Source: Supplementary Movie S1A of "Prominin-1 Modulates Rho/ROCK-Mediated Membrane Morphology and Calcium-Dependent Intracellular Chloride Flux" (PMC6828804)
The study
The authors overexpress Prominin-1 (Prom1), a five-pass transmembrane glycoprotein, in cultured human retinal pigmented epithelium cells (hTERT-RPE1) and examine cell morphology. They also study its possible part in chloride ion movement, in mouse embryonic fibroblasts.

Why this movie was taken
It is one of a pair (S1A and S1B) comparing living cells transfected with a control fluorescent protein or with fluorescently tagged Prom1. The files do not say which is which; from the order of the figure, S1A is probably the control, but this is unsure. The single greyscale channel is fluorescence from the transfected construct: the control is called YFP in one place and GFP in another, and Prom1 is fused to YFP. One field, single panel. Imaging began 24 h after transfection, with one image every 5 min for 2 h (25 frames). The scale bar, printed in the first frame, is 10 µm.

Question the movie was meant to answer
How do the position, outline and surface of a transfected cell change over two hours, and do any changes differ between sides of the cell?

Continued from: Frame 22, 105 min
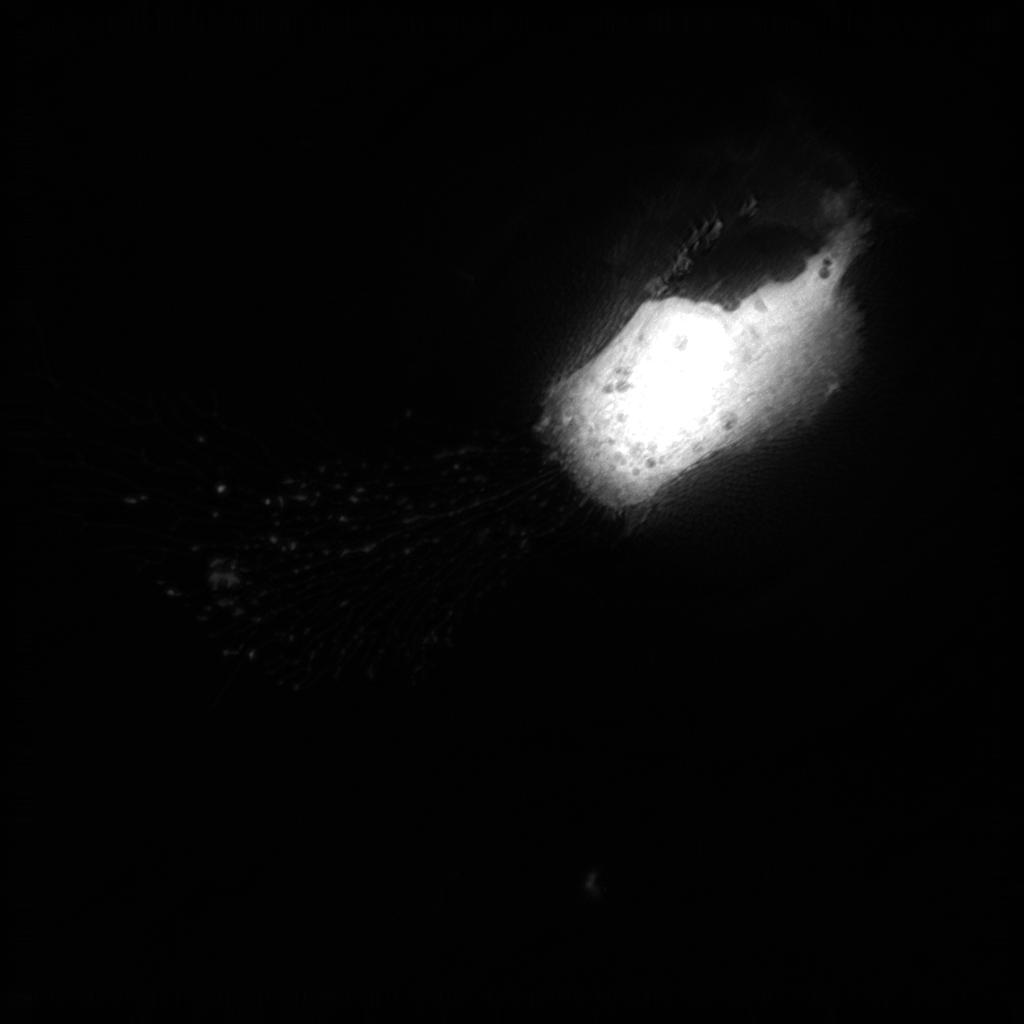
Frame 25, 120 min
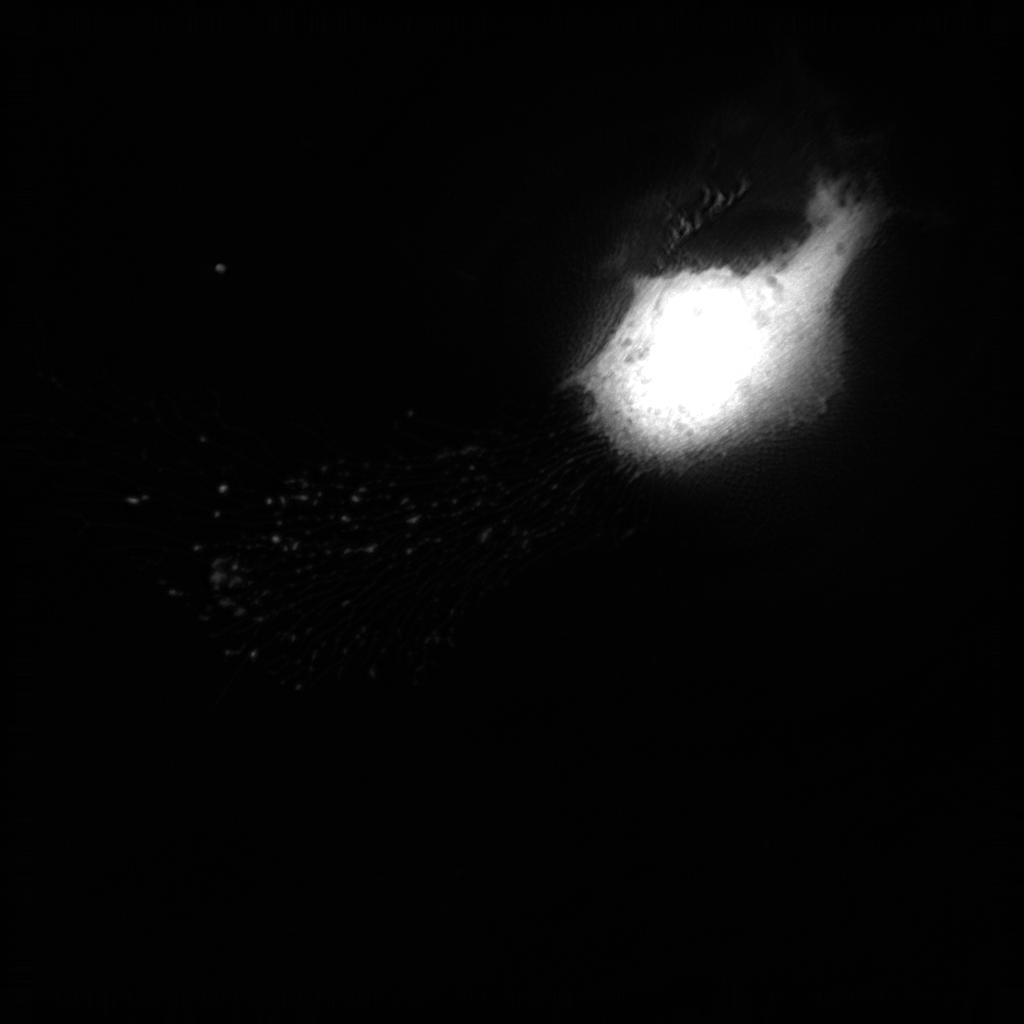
The cell concentrates its filled front in one arm while the rest of its thick edge contracts. The arm extends slightly by 110 min, then mainly widens and fills, probably over lamella already gripping the substrate; the lamella's own edge gains about another 7 µm. The opposite frontal shoulder stays until 110 min, then draws back about 2 µm, completing the selection of one front.

The rear corners again release in turn. The one away from the notch withdraws about 5 µm by 110 min, then slows; the notched-flank corner follows and is drawn into a point, probably by a lingering adhesion. The probable nucleolus keeps moving toward the notched flank, about 6 µm, while the saturated centre enlarges, suggesting a shorter, thicker cell.

Beads on the fibres left behind stay put, and most grow brighter than they were at 105 min, as if label is gathering into them, although slightly sharper focus could account for part of this. They could be migrasomes, vesicles that form by local swelling of retraction fibres in other migrating cells (PMC9950420), but this label cannot identify them. Over two hours the flanks clearly differ, but one cell cannot link that to Prom1.

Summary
This flat epithelial cell moves by spreading a very thin lamella, filling it with cytoplasm and pulling its rear free. Actin assembly, integrin adhesion and actomyosin contraction probably drive this, though none is labelled. Branched threads behind the tapered end at 0 min suggest that it was already migrating. The rear withdraws about 17 µm between 5 and 15 min, leaving threads and a round membrane patch on the substrate. From 15 to 30 min the contents move forward and a narrow tongue extends at one side of the front. By 60 min the tongue has become a streaked fan, and by 75 min it has split into two arms. These collapse into a blunt front by 90 min while the rear keeps withdrawing. From 90 to 120 min the cell rebuilds one arm toward the notched flank, draws in the opposite frontal shoulder and pivots as its rear corners release in turn. Throughout, the faint lamella leads on the notched flank, advancing roughly 45 µm in all and nearly pausing only from 75 to 90 min. The central body moves nearly 50 µm, averaging about 0.4 µm/min, and the cell ends shorter, broader and probably thicker.

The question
The movie largely answers it for this cell. Position and outline change clearly: the cell travels steadily but changes from a long ellipse (0 min) to a notched body with a fan (60 min), a blunt form (90 min) and a compact body with one arm (120 min). The sides differ. One flank carries the leading lamella, which spans the notch, and the beaded membrane, while the other is smoother for most of the movie. The rear leaves the long field of fibres. Surface change is less certain because the centre saturates and focus varies. In the paired movie, S1B, label outlines dense, branched membrane threads on several cells, whereas here it fills the cytoplasm and probably the nucleus; this is therefore very probably the soluble control. The S1B cell also travels tens of micrometres. Because this control leaves fibres too, leaving fibres does not by itself require added Prom1. The difference in visible threads cannot be read as a difference in number from these two movies alone, since a membrane label shows thin threads far better than a soluble one.

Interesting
Beads remain on the retraction fibres, stay in place and mostly brighten from 90 to 120 min. They could be migrasomes, which form by swelling of such fibres in other cells (PMC9950420), or simply swellings or torn membrane. I am confident they are left behind, moderately sure they grow because focus also sharpens, and unsure of their identity; tetraspanin-4 labelling and electron microscopy would test this, and counts with the same membrane marker in control and Prom1 cells would show any effect.

The beaded membrane beside the notch persists and travels with the cell, unlike the rear fibres. It may be folds on the thin lamella, perhaps a membrane reserve. I am fairly sure it is attached, but not what it is; a membrane dye with actin labelling and three-dimensional imaging would help.

One vacuole runs about 17 µm frontward between 75 and 85 min while its neighbour moves about 4 µm, suggesting selective motor transport. Confidence is moderate because similar vacuoles could be confused between 5-min frames. Faster imaging with lysosome or lipid markers, with and without nocodazole, would test it.

